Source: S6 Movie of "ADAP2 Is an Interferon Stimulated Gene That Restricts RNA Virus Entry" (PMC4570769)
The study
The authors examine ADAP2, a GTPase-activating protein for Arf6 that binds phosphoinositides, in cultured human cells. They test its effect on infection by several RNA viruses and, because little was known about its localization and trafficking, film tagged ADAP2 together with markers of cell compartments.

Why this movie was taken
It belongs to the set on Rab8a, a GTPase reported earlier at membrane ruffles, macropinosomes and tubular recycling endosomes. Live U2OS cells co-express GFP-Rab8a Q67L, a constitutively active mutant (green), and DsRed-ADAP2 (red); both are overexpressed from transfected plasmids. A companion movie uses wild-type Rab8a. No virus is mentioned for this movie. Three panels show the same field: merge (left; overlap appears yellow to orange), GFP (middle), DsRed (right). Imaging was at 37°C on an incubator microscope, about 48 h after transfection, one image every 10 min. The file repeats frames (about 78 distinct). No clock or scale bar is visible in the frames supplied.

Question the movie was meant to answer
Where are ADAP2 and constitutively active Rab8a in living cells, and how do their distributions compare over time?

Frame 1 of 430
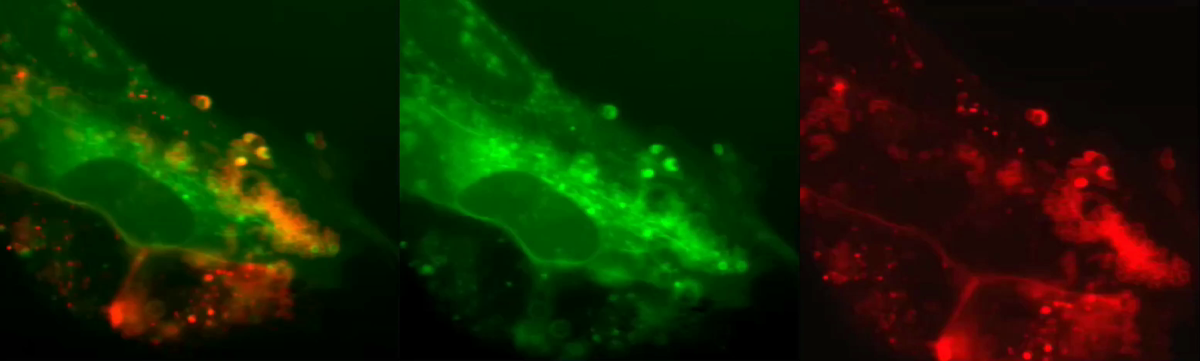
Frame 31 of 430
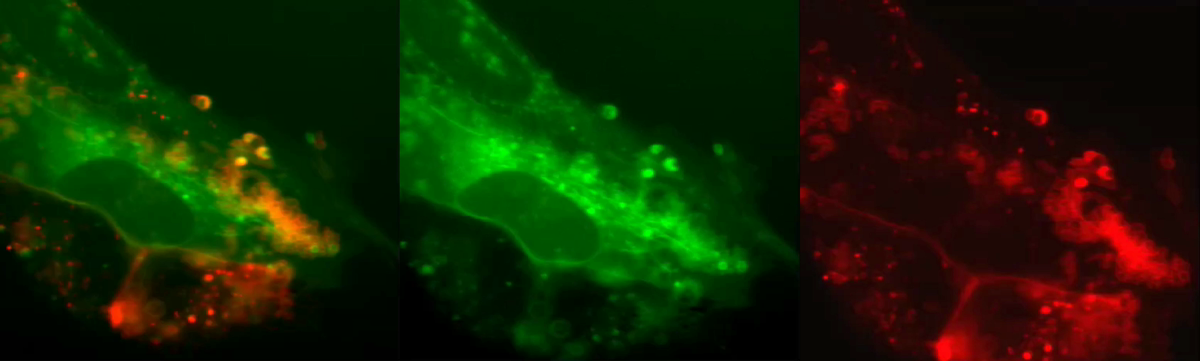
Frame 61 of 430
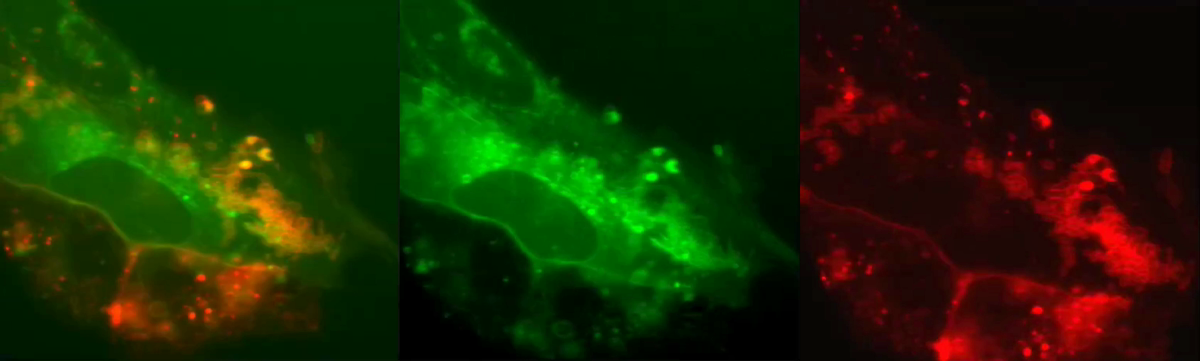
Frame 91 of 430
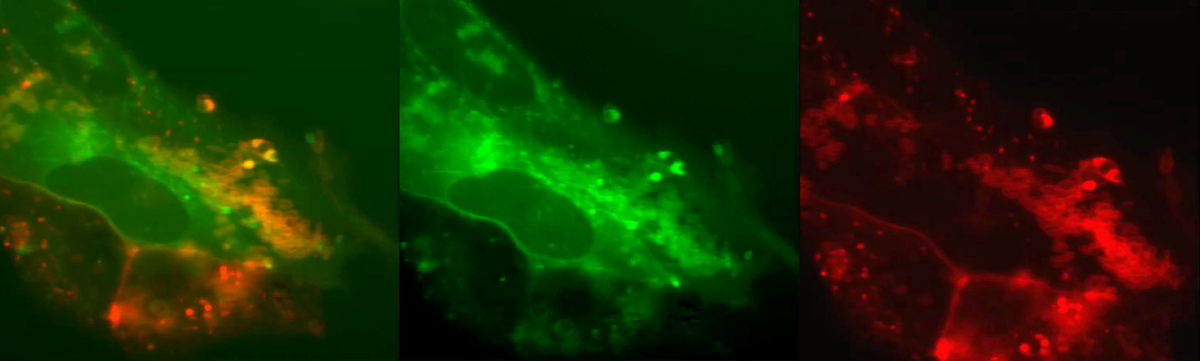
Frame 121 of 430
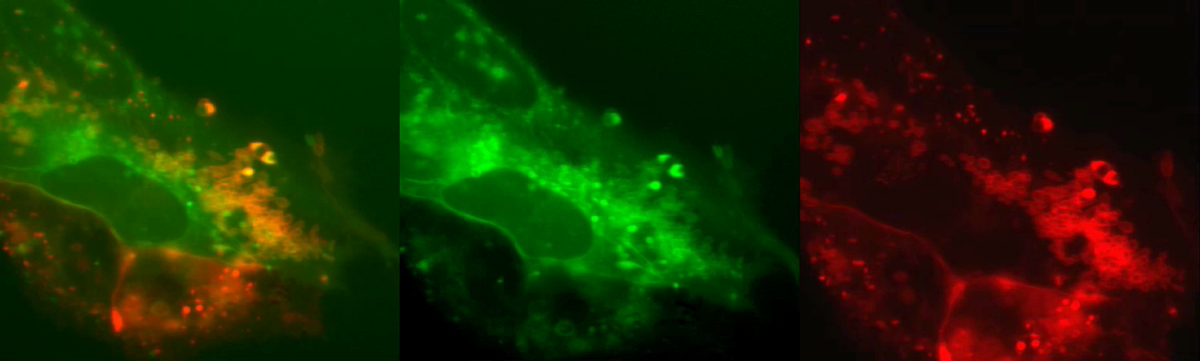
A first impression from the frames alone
A polarised vesicle condenses, a dim round body appears beside it, and the body then disappears. Seen: ADAP2 first marks a ring with a thicker side. By frames 135-221 it fills a half-moon cap, with Rab8a enriched on the same side. At frame 232 the signal is a compact spot. At 265-303 a dim round body, outlined by Rab8a and bulging past the cell margin, adjoins the spot. By 331 the body is gone and the spot remains. Inference: the vesicle may have separated its membrane into an enriched domain and a poor one, lost fluid and kept the enriched part. It may instead have fed a surface bleb, fused partly with the plasma membrane, or lost a membrane-bound body from the cell. Steady shrinkage of one macropinosome does not readily explain a larger dim body appearing after condensation. Rotation or a focus change could also give this order of images.

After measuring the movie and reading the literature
Two-sided vesicle keeps bright cap, loses dim side
In one vesicle at the edge of one cell, two labelled proteins are gathered in a bright cap that becomes compact, while the attached dim side fades from view and a small bright spot remains.

This report concerns one vesicle in one cell. The tests that would settle its fate (z-stack, lumenal dye, surface marker) cannot be run on this movie, and the focus check was partly unfavourable. The movie contains 14 real images, 10 minutes apart, each repeated about 33 times.

At the upper margin of the central cell, the vesicle is two-sided from 10-20 minutes: a bright cap containing ADAP2 and active Rab8a, and a dimmer half. Between 60 and 70 minutes the Rab8a cap compacts; its half-maximum area falls from 66 to 37 pixels and stays at 35-47 thereafter. A second threshold agrees in direction. ADAP2 is clipped and can be measured only weakly.

The first reader described a new round body beside the condensed spot at frame 265. The pixels correct this: at frame 232 the spot is already surrounded by dim material continuous in position with the earlier dim half. The spot then shifts about 80 degrees to the body's edge. Enlargement is uncertain: hand-placed radii rise from 9 to 12.5 pixels in green, but only from 11 to 13 in red. The body's red signal is 61 at 80 minutes and 51 at 90, against an approximate later control of 39-41; at 100 minutes it is 40. A green outline shows mainly on the cell side, and a faint green patch persists at 100 minutes.

What is seen is a cap that compacts and an attached dim part that goes. One vacuole with a concentrated domain, or a docked dense compartment, fits best, at about 55%. Rotation probably contributes, but the cap shrank before the turn. A cytosol-filled bleb poorly explains the red excess, though its green level is close to cytosol. Focus remains a concern: green sharpness drops at the image where the body is gone, while red hardly changes. Transfer of label into the cap is not supported, since its red sum falls. Whether the dim part emptied, fused with the surface, burst or was shed is untested.

One neighbouring capped ring also ends as compact blobs, by eye. None of five other movies showed the full sequence; S9 has a marginal ring that simply shrinks.

Fig 4C of the source paper arrows this vesicle from 0 to 70 minutes, so the cap and condensation are printed, but not the later loss. The passages read use it only for colocalization. Macropinosome subdomains are known. What remains is an undescribed late stage of a single vesicle, of modest interest until repeated.

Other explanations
1. Rotation alone: about 12%. For: the spot moves about 80 degrees round the outline between 70' and 80'; red outline growth is small. Against: the green spot stays at roughly 60-70% or less of its 60' area in all later images, and already shrank between 60' and 70' without angular shift (0 to about -5 degrees). Rotation is probably a component.
2. Focus or height change alone: about 15%. For: blurred body at 70-90', no z-stack, green sharpness dip at 100'. Against: compact spot persists, red sharpness hardly changes, no red haze over the later control.
3. Unrelated bleb lying against a shrunken vesicle: about 15%. For: at the margin; green interior (60) near cytosol (64) at 80'; weak outward rim. Against: red interior exceeds cytosol and the later control; dim material adjoined the cap earlier.
4. Two tethered compartments from the start: not separable here from a membrane domain; kept inside the best explanation.
5. Partial fusion with the surface, rupture, or shedding: possible fates of the dim part, none tested.
6. Bleaching, splice or display change: under 3%; the published figure shows the same object to 70'.

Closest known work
PMC8325962 (opened in passages), nearest opened: JIP4 and Phafin2 gather at macropinosome subdomains from which actin-rich recycling tubules emerge. Same: one-sided enrichment of trafficking proteins on a macropinosome. Differs: other proteins, RPE-1 cells, tubules. Left as new: in one vesicle, an ADAP2/Rab8a Q67L cap persists as a spot after its dim side goes.
PMC9203271 (abstract only): macropinosomes shrink by ion efflux, which aids budding. Here simple shrinkage of the whole is not what is seen.
PMC4197780 (abstract only): osmotic swelling of synthetic giant vesicles promotes domains in swell-burst cycles; a lead only.
PMC4570769 (source; passages read, Figs 3 and 4 viewed): same vesicle to 70 min, shown for colocalization.

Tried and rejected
Automatic circle fits gave wrong circles on several images. Threshold areas of the whole red object merged with cytosol; only the bright-cap sum is quoted from that call. About 78 time points: rejected, 14 exist. Same-coordinate comparison of green and red panels: rejected, panels are offset. In S5 green and red outlines of moving vesicles do not coincide, so fine domain separation between colours is not trusted. Label transfer into the cap: not supported.

